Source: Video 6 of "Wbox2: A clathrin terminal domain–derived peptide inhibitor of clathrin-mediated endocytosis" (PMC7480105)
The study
The authors ask what the N-terminal domain of the clathrin heavy chain does in clathrin-mediated endocytosis. They overexpress fragments of it in cultured human cells, and they also design short membrane-permeant peptides copied from its protein-binding sites and test what these do to cells.

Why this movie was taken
It shows living ARPE (ARPE19, human retinal pigment epithelial) cells incubated with 20 µM Wbox2, a TAT-tagged peptide built from residues of the "W-box" site. The cells stably express α-eGFP-AP2 (reports the AP2 adaptor complex; left panel, labelled AP2) and mRuby-CLCa (reports clathrin light chain a; right panel, labelled CLC). Both panels show the same field in greyscale. Imaging is TIRF (penetration depth about 80 nm), so mainly fluorescence at or near the membrane against the coverslip is seen; the two channels are taken one after the other within 1 s. One frame per second for 7.5 min, played 50 times faster. No scale bar or clock is given, the time since peptide addition is not stated, and no untreated cell is shown in this file.

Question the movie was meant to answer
How do AP2 and clathrin structures at the cell surface behave over time in the presence of the peptide?

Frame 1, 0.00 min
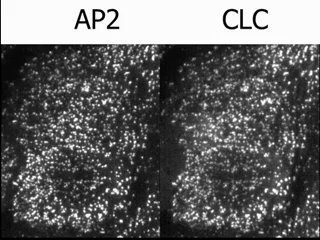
Clathrin-coated pits stud the lower membrane of this ARPE cell, each a site where the cell can package receptors for uptake. AP2 normally binds PI(4,5)P2 and cargo at the inner leaflet and recruits clathrin triskelia, whose terminal domains bind adaptors and other endocytic proteins while the lattice grows and curves. In untreated cells, known from other work, productive pits typically mature over tens of seconds to a minute or two, then dynamin cuts the neck and the vesicle uncoats; many small assemblies abort sooner. Wbox2 mimics one terminal-domain binding site, so it may compete for partners needed to initiate, mature or release a pit.

At this moment coats are abundant, and most AP2 spots have a CLC counterpart, so the peptide has not abolished AP2 recruitment or its association with clathrin, assuming it is already acting. The spots vary in brightness, with larger ones toward the cell margins that could be big coats or unresolved clusters. CLC also has a faint haze, probably unassembled or deeper clathrin. At one flank, a neighbour shows AP2 spots with little CLC, probably through low mRuby-CLCa expression. A single frame cannot distinguish pits that are turning over from stalled ones; the persistence of individual spots will.

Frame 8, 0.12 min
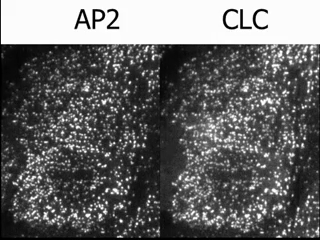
The coated pits hold their places and their coats over these seven seconds. Nearly every bright AP2 spot and its CLC partner, including the clusters near the cell margins, is still in the same position, and I can't pick out a convincing new pit or a clear loss among the bright ones. Small brightness differences among the dimmer spots are no larger than frame-to-frame flicker.

This fixity fits coats anchored to the membrane through AP2 bound to lipid and cargo, whereas free vesicles would wander or leave the thin illuminated layer. It does not mean the coats are chemically inert, because clathrin and AP2 can exchange with the cytosolic pool while a spot's total stays constant.

Nor does it yet show that Wbox2 stalls pits. Even in untreated cells, known from other work, most productive pits outlast seven seconds, so only spots persisting for minutes would point to arrest.

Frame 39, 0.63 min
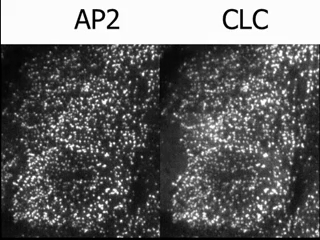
Most coated pits keep both AP2 and clathrin over these thirty seconds: about nine in ten of the brighter AP2 spots hold at least half their signal at one site, and few bright ones are new. The close doublet beside the coat-poor central zone and the cluster near the cell's flank persist throughout. Just above the doublet, the large coat at the outer end of the row bordering that zone also persists with a steady core, while its inner shoulder brightens in both channels. Triskelia and AP2 are probably joining a neighbouring pit too close to resolve, though the coat itself could be spreading.

Along the lower margin, several of the brightest spots weaken in both channels. Coat disassembly or vesicle departure could cause this, but so could the membrane lifting slightly from the coverslip, since TIRF signal falls steeply with height. I therefore wouldn't count these as completed uptake events.

If Wbox2 is acting, it hasn't stopped every coat from changing. In untreated RPE cells the commonest productive lifetime is about 26 s [PMC7192580], so losing so few bright coats hints at slow turnover, but persistence over minutes would be stronger evidence.

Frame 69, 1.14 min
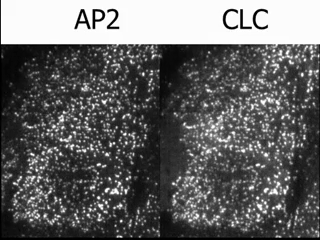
A few sites lose coat while most keep theirs: more than nine in ten of the brighter AP2 spots hold through these thirty seconds, and about three quarters of those present at the start have been there without a break for 68 s. The inner shoulder of the large coat above the doublet, which had brightened by the last note, falls to about half in both AP2 and clathrin within some twenty seconds. The core of the same coat stays bright. One pit leaving or aborting beside a persistent coat would explain this, so I can't call it a completed uptake event.

The doublet and the flank cluster have now held AP2 and clathrin for more than a minute. Higher on the same flank, scattered spots join into a short arc in both channels, probably several coats forming or enlarging side by side.

Assuming Wbox2 is acting, it still permits coat gain and loss, but these are the exception. The persistent sites are passing the usual productive lifetime. Large clathrin structures can live for minutes in some untreated cells [PMC2731173], so those alone are weak evidence; the persistence of ordinary spots matters more.

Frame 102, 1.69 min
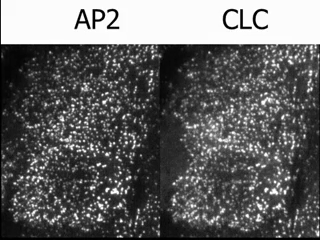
The coats mostly stay put, and one grows steadily. Just beside the large coat, on its flank-facing side, a small coat gains AP2 and clathrin together through these 33 seconds, nearly doubling both, as expected when adaptor and triskelia join one growing pit. The arc high on the flank holds its shape and its signal in both channels. The curved chain above the coat-poor zone begins to straighten as its raised limb dims, which suggests a row of separate pits with their own lifetimes, since one continuous plaque would be more likely to change as a unit. Budding, abortive disassembly or a small lift of the membrane could each explain that loss.

The doublet, the large coat and the compact flank cluster keep both proteins for a hundred seconds, although replacement of pits within the cluster would be hard to see. They are not special: roughly six in ten of the brighter spots present at the start have stayed at their sites without a break. Total density hardly changes because both losses and gains are few in each half-minute. Wbox2, if active, has not caused a complete arrest, but this is slow for a field of ordinary pits.

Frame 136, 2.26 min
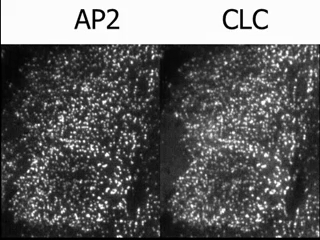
The compact flank cluster, one of the brightest coat assemblies so far, now partly breaks up. Its bright centre loses about a third of its AP2 and clathrin over this half-minute, leaving several separate spots that keep both proteins. This weakens the case for one stable plaque and fits a crowd of pits, each ending on its own schedule. The ring-like group just below it also thins into isolated spots. The crescent above the coat-poor zone does not vanish but straightens: its curved limb goes while coats line up along its base, so the chain now runs parallel to the zone's border.

The doublet survives past two minutes with its members clearly separate and no closer together, and one of them still gains AP2 and CLC. The large coat above it also brightens in both channels. These sites are therefore still recruiting coat at an age when most untreated pits have finished.

AP2 and CLC fall together at the cluster, so clathrin is not being stripped while its adaptor stays behind. Budding, abortive disassembly or local membrane lift near the margin could all produce that paired loss. With Wbox2 present, assembly and loss both go on, but only a small minority of the brighter coats end in this half-minute.

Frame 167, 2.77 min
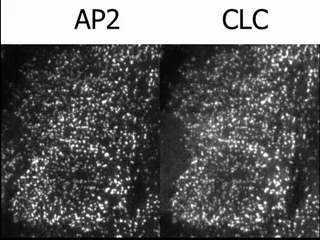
The doublet, one of the long-lived pairs followed here, dims but does not end. In one member CLC and AP2 drop over roughly ten seconds, by about a third at most, then level off; the other loses somewhat less. Both members stay resolved and keep both proteins. Part of each coat may have been shed, or an unresolved neighbour may have left, so I can't call this uptake, and after more than two and a half minutes the two pits look slow to mature.

Close beside the large coat, toward the flank, a new coat appears and brightens in both channels over about fifteen seconds, then holds. AP2 and clathrin rise together there, so initiation and joint recruitment still work. The large coat itself remains bright. The flank cluster keeps a similar total of coat while its brighter members rearrange.

The row bordering the coat-poor zone mostly persists, as do about nine in ten of the brighter AP2 spots over this half-minute. If Wbox2 is acting, it leaves assembly and loss possible while most coats remain in place; slowed maturation or slowed disassembly would both be compatible with this.

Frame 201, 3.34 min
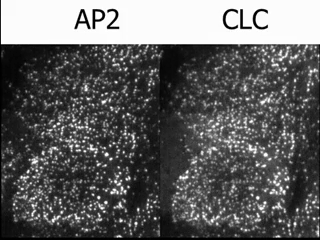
Coats are lost and gained in a few neighbouring patches while most stay. The row bordering the coat-poor zone, which had mostly persisted until now, loses the short streak at its inner end. Over about fifteen to twenty seconds the streak dims in AP2 and CLC and breaks into separate spots, while the large coat at the row's outer end keeps both proteins and has now done so for the whole 3.3 minutes. Because neighbours end independently, the row is probably several pits lined up on shared membrane or cytoskeletal features, and not one plaque.

The newer coat beside the large one gains more AP2 and a little CLC, consistent with continued recruitment, but stays about half as bright. Both members of the doublet are still there with both proteins; one loses AP2 slowly while its clathrin holds. Near the lower margin, a thin chain of coats appears in both channels. New assembly could produce it, but so could the membrane settling closer to the glass.

With Wbox2 present, paired assembly and loss go on, but slowly: more than four in ten of the bright AP2 spots from the opening frame have not left their sites in over three minutes.

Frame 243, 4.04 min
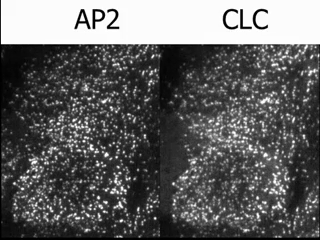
One member of the old doublet now loses clathrin. Its AP2 had been declining slowly since the previous interval, but its CLC holds until about fifteen seconds in and then falls by about 40% in roughly fifteen seconds. Adaptor falling before clathrin fits a pit finishing or being replaced, though signal from close neighbours remains and TIRF can't show release. Its partner fades only slightly.

The newer coat beside the large one reaches the end of its bright phase. It peaks in both channels and then loses about a third in the last twelve seconds or so, leaving a clear remnant. Having been bright for about a minute and a half, it is already long-lived for an untreated RPE pit, yet it is not frozen.

The coats in the upper part of the flank cluster brighten slightly for about half a minute and then fall back. The chain near the lower margin stays visible as a line for some twenty seconds before it breaks into spots.

The large coat at the outer end of the row keeps both proteins at a steady level. With Wbox2 present, about nine in ten of the brighter AP2 spots again stay in place, so the coats that change are a slow-ticking minority.

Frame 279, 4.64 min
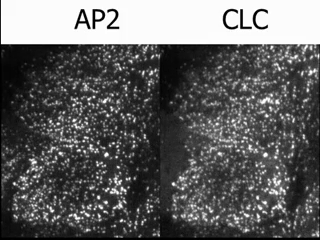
The newer coat beside the large one now ends: it fades to less than half in both AP2 and CLC, about two minutes after it appeared. Budding with uncoating or a slow abort would look alike here, but the site shows that a coat can still be built and lost in this cell.

The large coat at the outer end of the row holds its AP2 and clathrin and ends slightly brighter, having occupied its site for more than four and a half minutes. Either its lattice is being replenished or new pits join it below the resolution limit.

At the opposite side of the coat-poor zone's upper border, another coat brightens over about half a minute and keeps both proteins, consistent with continued recruitment. The crowded patch above the row thins gradually, more obviously in CLC. Within it, a short line of coats stands out midway and then weakens, probably separate pits briefly aligned along a membrane or cytoskeletal feature.

The cell's free margin, beyond the crowded patch, is drawing inward, and its coats and diffuse signal fade together, so some coat loss there is retraction or lifting. The flank cluster keeps many of its coats. With Wbox2 present, single sites still cycle, while most persist.

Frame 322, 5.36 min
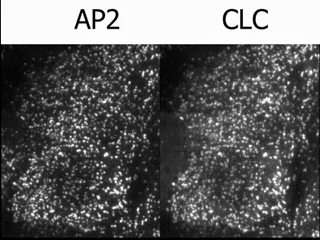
Large and small coats continue on different schedules. The large coat at the row's outer end keeps AP2 and clathrin throughout, more than five minutes after the movie began, with only a slight dimming in both. Just beside it, where the earlier small coat had ended, AP2 and clathrin rise again about midway and remain. A second pit is probably starting on the same patch of membrane, which suggests that this place keeps lipid, cargo or adaptor favourable for assembly.

The coat that had brightened across the coat-poor zone's border holds both proteins to the end of the interval without a decline, so it has reached a plateau after its growth.

The flank cluster stays crowded while its brightest spots rearrange, consistent with continued exchange of pits within one favourable patch. Overall density is steady. With Wbox2 present, coats still assemble, yet about one in five of the bright spots from the opening frame have held their sites for more than five minutes, far beyond the usual productive lifetime. Slowed maturation would give this, as would repeated replacement too close to resolve.

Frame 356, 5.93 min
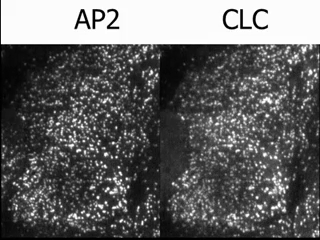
The coat across the coat-poor zone's border, whose AP2 and clathrin had held level, now finishes its life. It stays visible for about six seconds, dims by about twelve, and is largely gone from both AP2 and CLC well before the end, the two proteins leaving together. Budding with uncoating or an aborted assembly would each fit, and TIRF loss alone can't separate them.

The large coat at the row's outer end has its deepest dip so far, losing about a quarter of both proteins by late in the interval, then starts to recover. It never disappears, so part of the assembly was probably shed and replaced around a lasting core. Two small coats beside it also persist as separate spots, and at the old doublet one member regains AP2 and clathrin, again at a site used before. Farther inward, a short line of coats gains clathrin about midway and keeps it, matching AP2 in the same place, probably as triskelia join sites holding adaptor.

The flank cluster again opens into spots and then refills. With Wbox2 present, clathrin is still recruited and lost within tens of seconds at some sites, but these are few against the many that stay.

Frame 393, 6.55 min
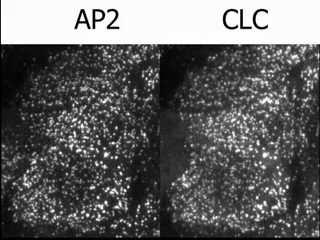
The cell is building coats along the margin that faces the CLC-poor neighbour while the opposite flank loses some. Two groups on that margin, one by the end of the coat-poor zone's border and one farther down, strengthen in both AP2 and CLC over this half-minute, so adaptor and clathrin are being recruited there together. Spots between them show little net change.

The flank cluster thins into separate coats, mostly in the last fifteen to twenty seconds, with AP2 and clathrin falling together; its upper part loses about half its coat signal. Several pits ending close in time would do this, but a shared fall can also come from a small lift of the membrane near the edge. The short line of coats that had gained clathrin also breaks up, fitting several pits with brief lifetimes.

The large coat at the row's outer end recovers from its dip and ends brighter in both proteins, having held its site for all six and a half minutes. It is still recruiting coat, or new pits are joining it unresolved. With Wbox2 present, turnover remains uneven: some coats cycle, nearly nine in ten of the brighter AP2 spots stay through the half-minute, and general arrest is not supported.

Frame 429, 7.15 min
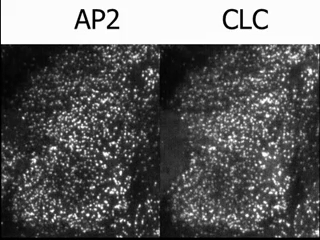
The large coat at the row's outer end is gaining neighbours. It has kept AP2 and clathrin at one site for more than seven minutes, and from about 6.9 min arms extend from it in both channels, turning a compact spot into a lobed one. New pits are probably forming against it too close to resolve, though a spreading flat lattice would look similar. The two small coats beside it remain; the outer one, which had been there for over five minutes, drops by about a third within twenty seconds but is still visible.

On the margin facing the CLC-poor neighbour, a compact coat group strengthens further in both channels within the first twelve seconds and persists, while the larger group farther down opens into a loop and then thins to about half. That margin is therefore assembling coats as well as losing them. A zigzag chain deeper in the cell keeps its shape while the crowded patch below it dims gradually, more in CLC than in AP2.

With Wbox2 present, assembly and loss continue close to the movie's end, but slowly. Sites lasting minutes may hold slowed coats or repeated, unresolved pits.

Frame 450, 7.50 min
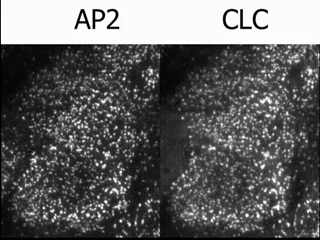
The cell ends the recording as it began, with a dense field of coats whose members assemble and end separately. On the flank away from the CLC-poor neighbour, scattered coats give way to an arch in both channels within about ten seconds, and it stays to the end. Recruitment to neighbouring pits is the likely cause, though small rearrangements among existing coats could contribute. The large coat at the outer end of the border row stays at its brightest in both AP2 and CLC and spreads into a star of several lobes, so by now it is probably more than one pit. The grouped coats at the other end of that border persist. The crowded patch above them continues to thin, leaving CLC haze.

Over 7.5 minutes with Wbox2 present, AP2 and clathrin mostly rise and fall together and dense coats remain, so assembly is not abolished. Turnover is slow: about one in seven of the brighter spots present at the start never leaves its site, against two or three in a hundred in this study's control movies of other cells. That fits slowed maturation or release. Cargo uptake was not measured, and a matched untreated cell would be needed to pin the slowing on the peptide.

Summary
AP2 binds PI(4,5)P2 and cargo at the inner leaflet and recruits clathrin, which assembles a coat that can bud and then uncoat. In this Wbox2-treated cell, coats are dense at 0.00 min and about four in five AP2 spots carry CLC. Most then stay where they are. Over each half-minute about nine in ten of the brighter AP2 spots hold at least half their signal, and about 15% of those in the opening frame never leave. A minority changes. A doublet dims slightly near 2.5 min and one member loses clathrin near 3.7 min, later regaining coat. A small coat appears at about 2.5 min, ends near 4.5 min, and another starts at its site. A coat across the border of the coat-poor zone grows until 4.8 min and is lost soon after 5.4 min. The large coat at the end of the border row lasts the whole movie, dips near 5.85 min, then ends at its brightest and lobed. Disappearance could mean budding, abortive disassembly or membrane lift.

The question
The movie shows dense, paired AP2 and clathrin structures that are mostly long-lived. A bright AP2 spot stays above half its signal for a median of about 160 s more (CLC about 120 s). By the same measure, spots in this study's control movies last about 50 s (AP2, Video 3) and 40-45 s (clathrin, Video 1), and a difference in spot density or size does not explain the gap. In cells overexpressing the terminal-domain fragment (Video 4), AP2 spots last even longer. Untreated RPE pits most often live about 26 s [PMC7192580]. Coats therefore turn over about three times more slowly here than in those controls, which fits impaired maturation or release without loss of assembly: new coats still form and some end. The comparison is one cell against others in a different experiment, the time since peptide addition is unknown, and long-lived sites may hide successive pits. Uptake was not measured.

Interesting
1. The free margin farthest from the coat-poor zone draws inward through the whole movie. Its coats fall by about 40% and its diffuse signal falls too, in both channels. This is probably retraction or lifting and not a coat-specific loss. I am sure of the change, less of the cause. A membrane marker with TIRF and widefield imaging, in treated and untreated cells, would separate these.

2. Some places are used again: the flank cluster breaks up and refills, and a coat returns beside the large coat where one had ended. This suggests a favourable patch of lipid, cargo or adhesion. The large coat could be a plaque; plaques in other cells last 271 ± 141 s, pits about 64 s [PMC2731173]. Moderate confidence, since spots overlap. Super-resolution tracking with an adhesion marker and dynamin could distinguish repeated budding from a plaque exchanging or fragmenting.

3. The neighbour has AP2 spots with almost no CLC spots, while smooth CLC haze fills part of that area. Low mRuby-CLCa expression is likeliest; poor incorporation into coats or background is possible. Low confidence. Staining endogenous clathrin heavy chain and measuring mRuby per cell would test this, and show whether expression level alters coat behaviour.

